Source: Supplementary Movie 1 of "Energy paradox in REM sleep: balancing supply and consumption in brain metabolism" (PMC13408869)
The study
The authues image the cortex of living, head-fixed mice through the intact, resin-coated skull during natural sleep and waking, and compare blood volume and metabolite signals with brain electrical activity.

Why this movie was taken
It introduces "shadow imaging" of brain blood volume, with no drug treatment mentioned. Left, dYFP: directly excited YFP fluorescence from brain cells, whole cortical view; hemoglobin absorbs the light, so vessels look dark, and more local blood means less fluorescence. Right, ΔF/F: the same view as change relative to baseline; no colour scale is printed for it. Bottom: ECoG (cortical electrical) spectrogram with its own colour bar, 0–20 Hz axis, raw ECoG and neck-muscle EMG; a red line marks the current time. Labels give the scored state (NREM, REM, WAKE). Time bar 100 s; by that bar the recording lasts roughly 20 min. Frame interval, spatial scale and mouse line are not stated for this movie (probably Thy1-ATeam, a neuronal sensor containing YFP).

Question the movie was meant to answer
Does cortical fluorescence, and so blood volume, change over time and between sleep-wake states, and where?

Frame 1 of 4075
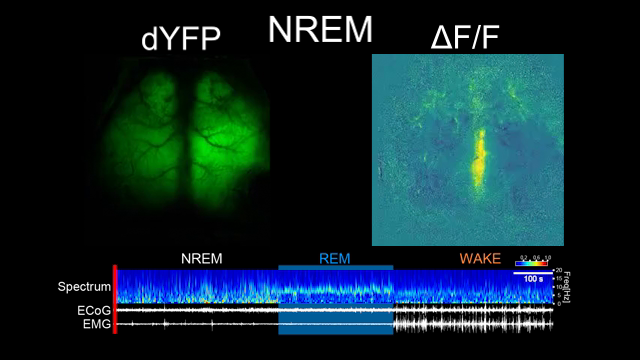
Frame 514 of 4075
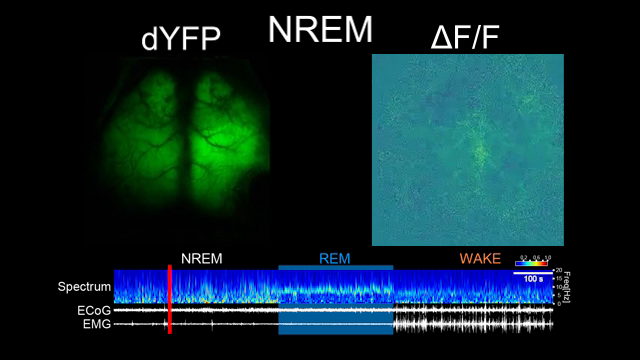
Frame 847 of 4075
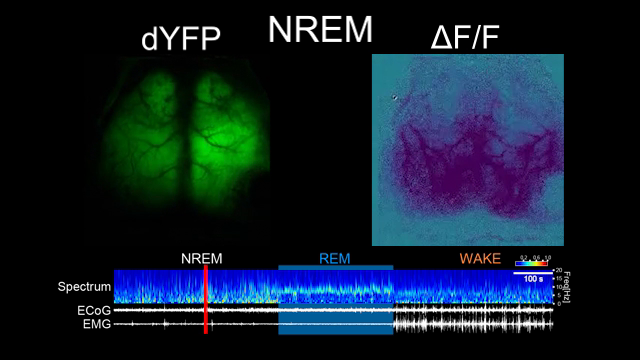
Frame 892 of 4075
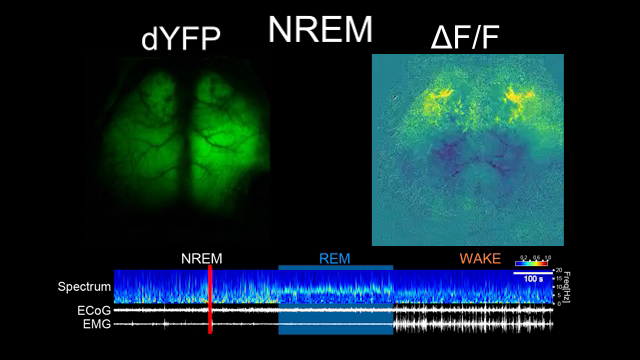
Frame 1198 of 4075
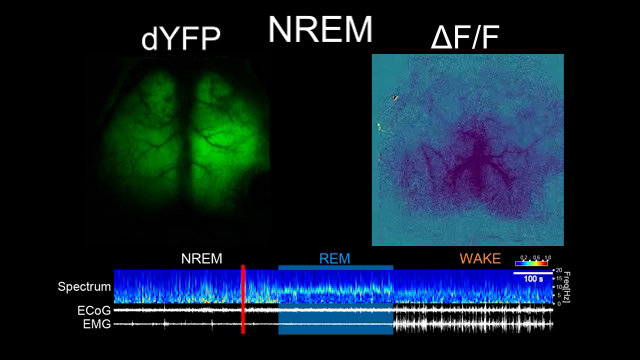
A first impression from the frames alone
The posterior midline drifts from an empty, WAKE-like state to a full one across NREM, partly independent of tissue. Frames: the midline is strongly above baseline at 1 and 117, as throughout WAKE, faint at 233, near baseline from 349 to 698 with small reversals, and below baseline in the sampled frames from 814 to 1511. At 930 and 1163 it stays dark although much tissue is at or above baseline, so it does not merely mirror tissue volume. It flips back to bright at the end of REM and remains bright in sampled WAKE frames. Inference: sinus, bridging-vein or dural volume may integrate time since arousal, and the opening frames may follow a recent awakening that was not recorded. A slow venous or pressure variable could track sleep depth and approach to REM. Established: draining and meningeal veins lose blood at locomotion onset in mice (PMC11931294). The region is dim, so fractional changes are exaggerated, and posture or brain height could give the same drift.

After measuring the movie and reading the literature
The brain's midline vein may fill during sleep
In one recording of one sleeping mouse, the dark strip over the large midline vein kept darkening for about seven minutes of non-dreaming sleep, as if filling with blood, partly apart from the neighbouring cortex, and reversed within seconds of waking.

One bout, one mouse, no replication: that limit comes first. Hemoglobin darkens the fluorescence of brain cells, and the dark straight strip at the posterior midline lies where the superior sagittal sinus runs. The first reader proposed that it passes from an empty, wake-like state to a full one across NREM sleep. The pixels show the drift; they do not show its cause.

In the raw panel the midline starts about 8% above its mid-NREM level, is about 6% below it in frames 900-1180, and about 15% below before REM. Flanking cortex is within 1% of baseline in the compared windows to frame 1180, with dips between them. In cortex-matched frames the midline still falls from +7 to -6. With cortex regressed out, the main structure on the slow-trend map is the midline strip; equally dim pixels stay flat to frame 1180. Shift is tiny, the valley keeps its width and both halves darken together. The opening frames are slightly softer, which could fill a dark strip, but late frames are softer too while the strip is darker. The fall is not steady: quick at 27-47 s, a plateau, then slower. After frame 1200 cortex and dim pixels also darken, part of the pre-REM rise the paper reports. At the one awakening the strip brightens within about 13 s.

The simplest reading is that midline venous or dural blood is expelled in wake and returns over minutes. Midline draining veins are known to lose blood at locomotion onset, and most dural vessels constrict in running. But the test across movies is poor. None of the others includes the midline. At the medial edge, 1 of 3 agrees: Movie 5 empties at the end of REM and recovers over about 180 s. Movie 2 moves both ways and Movie 4 goes the other way in REM. None of three muscle twitches in the main bout reset the strip. Time since arousal, sleep depth and approach to REM rise together here; the early fall argues only against approach to REM as sole driver. Deeper medial cortex or a change in brain height remains possible.

The parts of the paper I read neither mention nor plot this: text passages, Movie 1 legend, Figs 1, 3, 7, Supplementary Fig. 1. I found no report of sinus filling across NREM in mice in limited keyword searches.

Verdict: a real midline-confined slow signal in one recording; the venous source is inferred, and the arousal-memory idea is untested and gets little help from the other movies.

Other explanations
1. The strip mirrors cortical volume, amplified because it is dim. Against: cortex-matched frames, fast slope near 1, flat dim pixels to frame 1180. For: slow regression slope is 2.0 if time is left out, and it explains much of the fall after frame 1200. 10% as full explanation.
2. Deeper medial cortex (retrosplenial/cingulate walls under the sinus) gains blood while dorsal cortex does not. For: light in the strip comes from below or beside it; the paper finds the REM rise earliest in retrosplenial cortex. Against: parasagittal cortex is flat and the map follows the straight strip. Not excluded. 15%.
3. Brain height, posture or pressure changes sinus-cortex geometry or focus. For: slightly softer opening frames; no depth data. Against: symmetric change, fixed width, wrong sign of focus change late, tiny lateral shift. 12% as sole cause; it could also cause real venous emptying.
4. Illumination, bleaching or display drift. Against: flat panel background through most of NREM, spatial confinement, reversal at waking. 3%.
5. Sleep depth or approach to REM as the variable. A rival to time since arousal, not to the drift. The first fall at 27-47 s, over 350 s before REM, speaks against approach to REM as sole driver; sleep depth remains open.

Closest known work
Nearest: PMC11931294 (opened, passages): in awake mice locomotion causes a fast total-haemoglobin fall in large midline draining veins and meningeal veins. Same: midline venous emptying with activation. Left as new: slow darkening over minutes in sleep with flanking cortex near baseline, in one recording.
PMC4181491 (opened): 29 dural vessels constrict in locomotion (-11.2%), 8 do not respond, 3 dilate, while pial vessels dilate. Same: dural volume can oppose cortex. Differs: no sinus, no sleep.
PMC7758068 (opened, passages): blood volume and arterioles increase in NREM and REM in head-fixed mice. Differs: no sinus or midline result in passages read.
PMC11493778 (opened, passages): human NREM fMRI, pulsation power along the sagittal sinus, called a large blood reservoir. Differs: pulsation, not slow volume.
Sinus-plus-sleep searches returned mainly clinical papers, so absence is weak evidence.

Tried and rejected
Motion, focus, bleaching, saturation and dimness do not account for the drift to frame 1180; after that they, and shared cortical change, are not separated. Reset by NREM muscle twitches: 0 of 3. First medial-edge measurement in Movies 4 and 5 landed on the text label and gave zeros; redone with correct columns. Movies 2 and 4 do not repeat the effect. Spectral correlation not treated as causal.

